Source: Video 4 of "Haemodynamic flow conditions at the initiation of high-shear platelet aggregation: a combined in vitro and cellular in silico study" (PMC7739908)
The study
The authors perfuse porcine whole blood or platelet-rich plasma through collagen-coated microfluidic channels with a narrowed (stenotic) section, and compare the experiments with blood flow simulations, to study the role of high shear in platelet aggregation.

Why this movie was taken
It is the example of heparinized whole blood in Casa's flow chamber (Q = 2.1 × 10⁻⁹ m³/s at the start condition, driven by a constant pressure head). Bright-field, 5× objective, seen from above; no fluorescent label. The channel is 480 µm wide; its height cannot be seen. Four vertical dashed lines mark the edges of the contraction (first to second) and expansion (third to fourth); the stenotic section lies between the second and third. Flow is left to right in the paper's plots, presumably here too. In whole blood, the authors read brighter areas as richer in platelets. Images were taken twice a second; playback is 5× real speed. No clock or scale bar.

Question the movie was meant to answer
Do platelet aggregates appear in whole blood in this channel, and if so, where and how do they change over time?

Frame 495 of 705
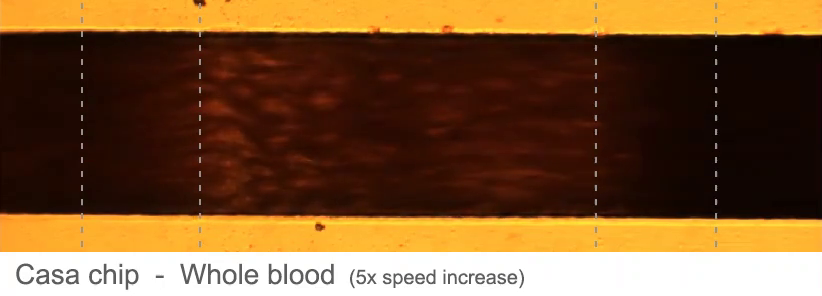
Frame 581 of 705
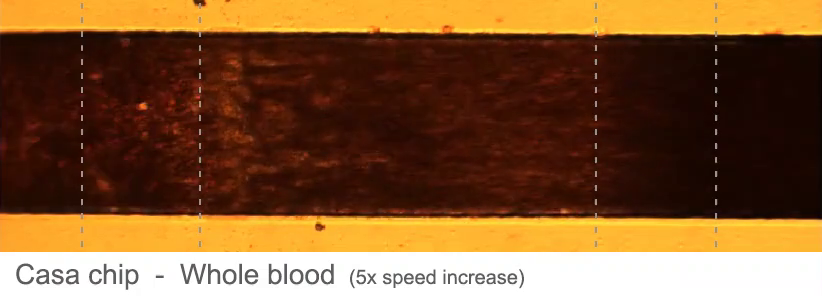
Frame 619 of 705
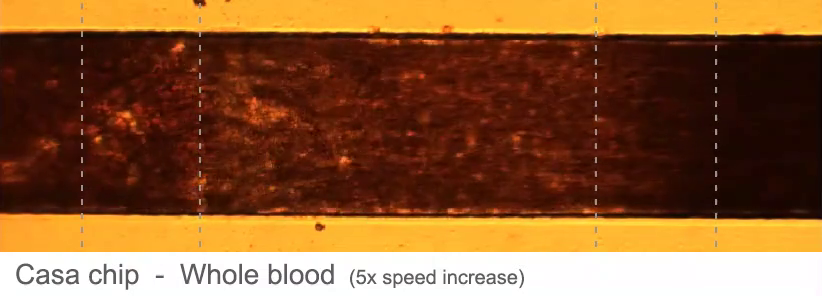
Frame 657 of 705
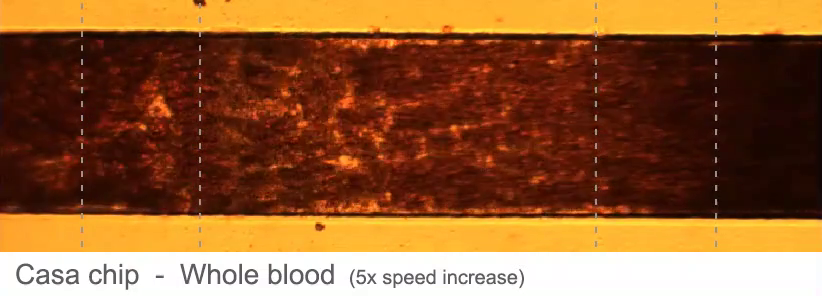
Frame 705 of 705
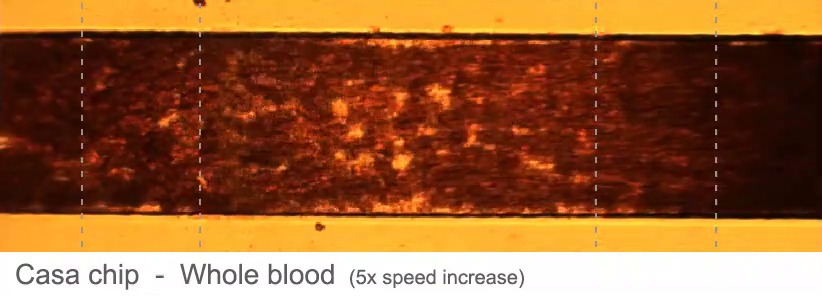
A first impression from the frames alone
The bright travelling web may come from the barrier as a parcel of plasma-rich leak or shed platelets. Seen: a grainy tongue lies behind the barrier at 607. Its leading edge appears to advance at roughly 10 µm/s through 626 (rough contact-sheet estimate). The web at 646-657 lies about where that edge would arrive at the measured creep of about 16 µm/s, and it then breaks into islands that keep drifting. Notes 18 and 19 described tongue and web separately. Inference: they may be one parcel released through the barrier, with deposits filtering red cells and passing plasma, or with loose aggregate breaking off. Pockets forming locally by red-cell clumping need no such origin. The brightest material sits just behind the barrier rather than evenly along the stenosis, which favours a link to it.

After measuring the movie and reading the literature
Bright patches keep emerging behind a platelet plug
After a platelet plug nearly stops pig blood in one narrowed channel, some bright, probably red-cell-poor patches keep growing from fixed spots just behind the deposits while others form or drift elsewhere, so the bright web is not one parcel released by the plug.

Untested first: no label separates plasma from platelets, and depth is unseen, so what the bright material is and why it appears remain inference. The one available test of upstream pockets crossing the plug failed in this movie.

Once platelets have nearly closed the channel, the blood only creeps. The first reader suspected that a tongue at the barrier travelled on as one parcel and became the bright web. Tongue and web are real. The web moves with the blood, about 14 µm/s late on, and upstream and stenosis speeds match the channel depths roughly. Measured drift carries the web region of 657 back to the barrier and tongue at 607, so a link to that zone was a fair guess.

The single parcel is not supported. In 11 of 11 images from 605 to 629 the tongue's tip stays between x=271 and 302, while blood moves about 61 pixels. Bright islands begin in other rows. Some of them grow like plumes: the upstream end stays put and the downstream end travels with the blood. Counting all rows, such plumes are 5/20, 8/22 and 6/25 patches just behind the deposits at three cut-offs, against 2/21, 0/22 and 0/14 farther downstream. They cluster at a few sites, and most other patches simply drift. Upstream gives 4/23, 1/13 and 0/6, so the contrast is weak at the lowest cut-off. In Video 2, plumes behind the stenosis are 9/74 and 1/50, upstream 0/81 and 0/43.

A local process acts too. Blood already beyond the main deposits brightens as it drifts, and so does upstream blood. In Video 2 bright pockets become more abundant upstream than behind the plug. This meets much of the reader's own refutation condition. Red-cell clumping at low shear is known (PMC6053157) and is the likely cause. Yet moving blood brightens most at x 320-360, 1.80 per image, and least at x 520-560, 0.17. The decline is gradual, so slower flow or longer residence near deposits could explain part of it.

The static bar stays bright, which argues against bulk shedding but not against small pieces.

I favour gaps opening throughout slowed blood plus repeated release of bright fluid near the deposits, about 0.6 for the pair. A sieve that holds back red cells is the most novel reading, at 0.4. The paper's figures stop at occlusion, and the nearest work, PMC7596481, treats clot shrinkage and permeability. Labelled plasma and platelets, with red-cell concentration measured on both sides, would decide it.

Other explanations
1. One parcel, tongue becoming web (about 0.07). For: mean drift back-projects the web to the tongue zone. Against: the tip stays within x 271-302 over 605-629 in 11 of 11 distinct images while blood passes, and plumes start at several rows and places.

2. Loose platelet aggregate shed from the deposit as main cause (about 0.1). For: platelets are bright and the deposit is near. Against: the static bar stays bright (mean at x=220: 82 at 571, 88 at 607, 94 at 705) and patches move with the blood. Small shed pieces are not excluded.

3. Gap formation everywhere, with no special role of the deposit (about 0.3). For: brightening far from deposits and upstream, 2 of 2 movies. Against: plume counts and brightening concentrated behind deposits. Slower flow or longer residence beside deposits could still produce part of that.

4. Bright pockets formed upstream pass through the plug (about 0.25 as contributor). For: a pocket reaches the 2nd line at 589-595 and the tongue appears at 599-605; a similar order in Video 2 at 660-715. Against: in the main movie row-shuffled nulls equal or beat the match in 4/15, 2/15, 14/15 and 1/15 at four gates; in Video 2 only 1 of 3 gates beats all nulls (r=0.32, null max 0.20).

5. Focus, exposure or saturation artefact (<0.03): outside brightness constant.

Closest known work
Nearest opened: PMC7596481 (passages). Same group, chambers and pig blood; bright in WB means fewer red cells; clots shrink, and shrinkage lowers permeability. What is left as new: the motion after near-arrest, with fixed-ended bright plumes behind the deposits.
PMC6863762 (passages opened): review; high-shear white thrombi hold few red cells and are more porous than coagulation clots. Makes a sieve plausible; no such plume in the passages read.
PMC6053157 (passages opened): human red-cell aggregates grow as shear falls below 10 s^-1 at 10% haematocrit. Basis for part A; no thrombus, lower haematocrit.
PMC11936424 (listing only): model of clot permeability and platelet flux.
PMC6805004 (listing only): light transmission of stored red cells in a microchannel.

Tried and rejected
Raw correlation over 10 file frames locked on to static deposits or hit its search limit; replaced by image-to-image tracking without duplicates and with the static median removed (zeros in a check are duplicates). Row-crossing correlation had no proper null; with one it does not support crossing in the main movie. First plume fits: 2 of 4 hand-picked rows were clean (left -1.46 and -0.14 px/s, right 5.79 and 6.95), 2 merged and were unusable; the upstream comparison lost its right edge. The all-row count replaces them. Single advancing tongue: rejected. Exposure change: rejected.

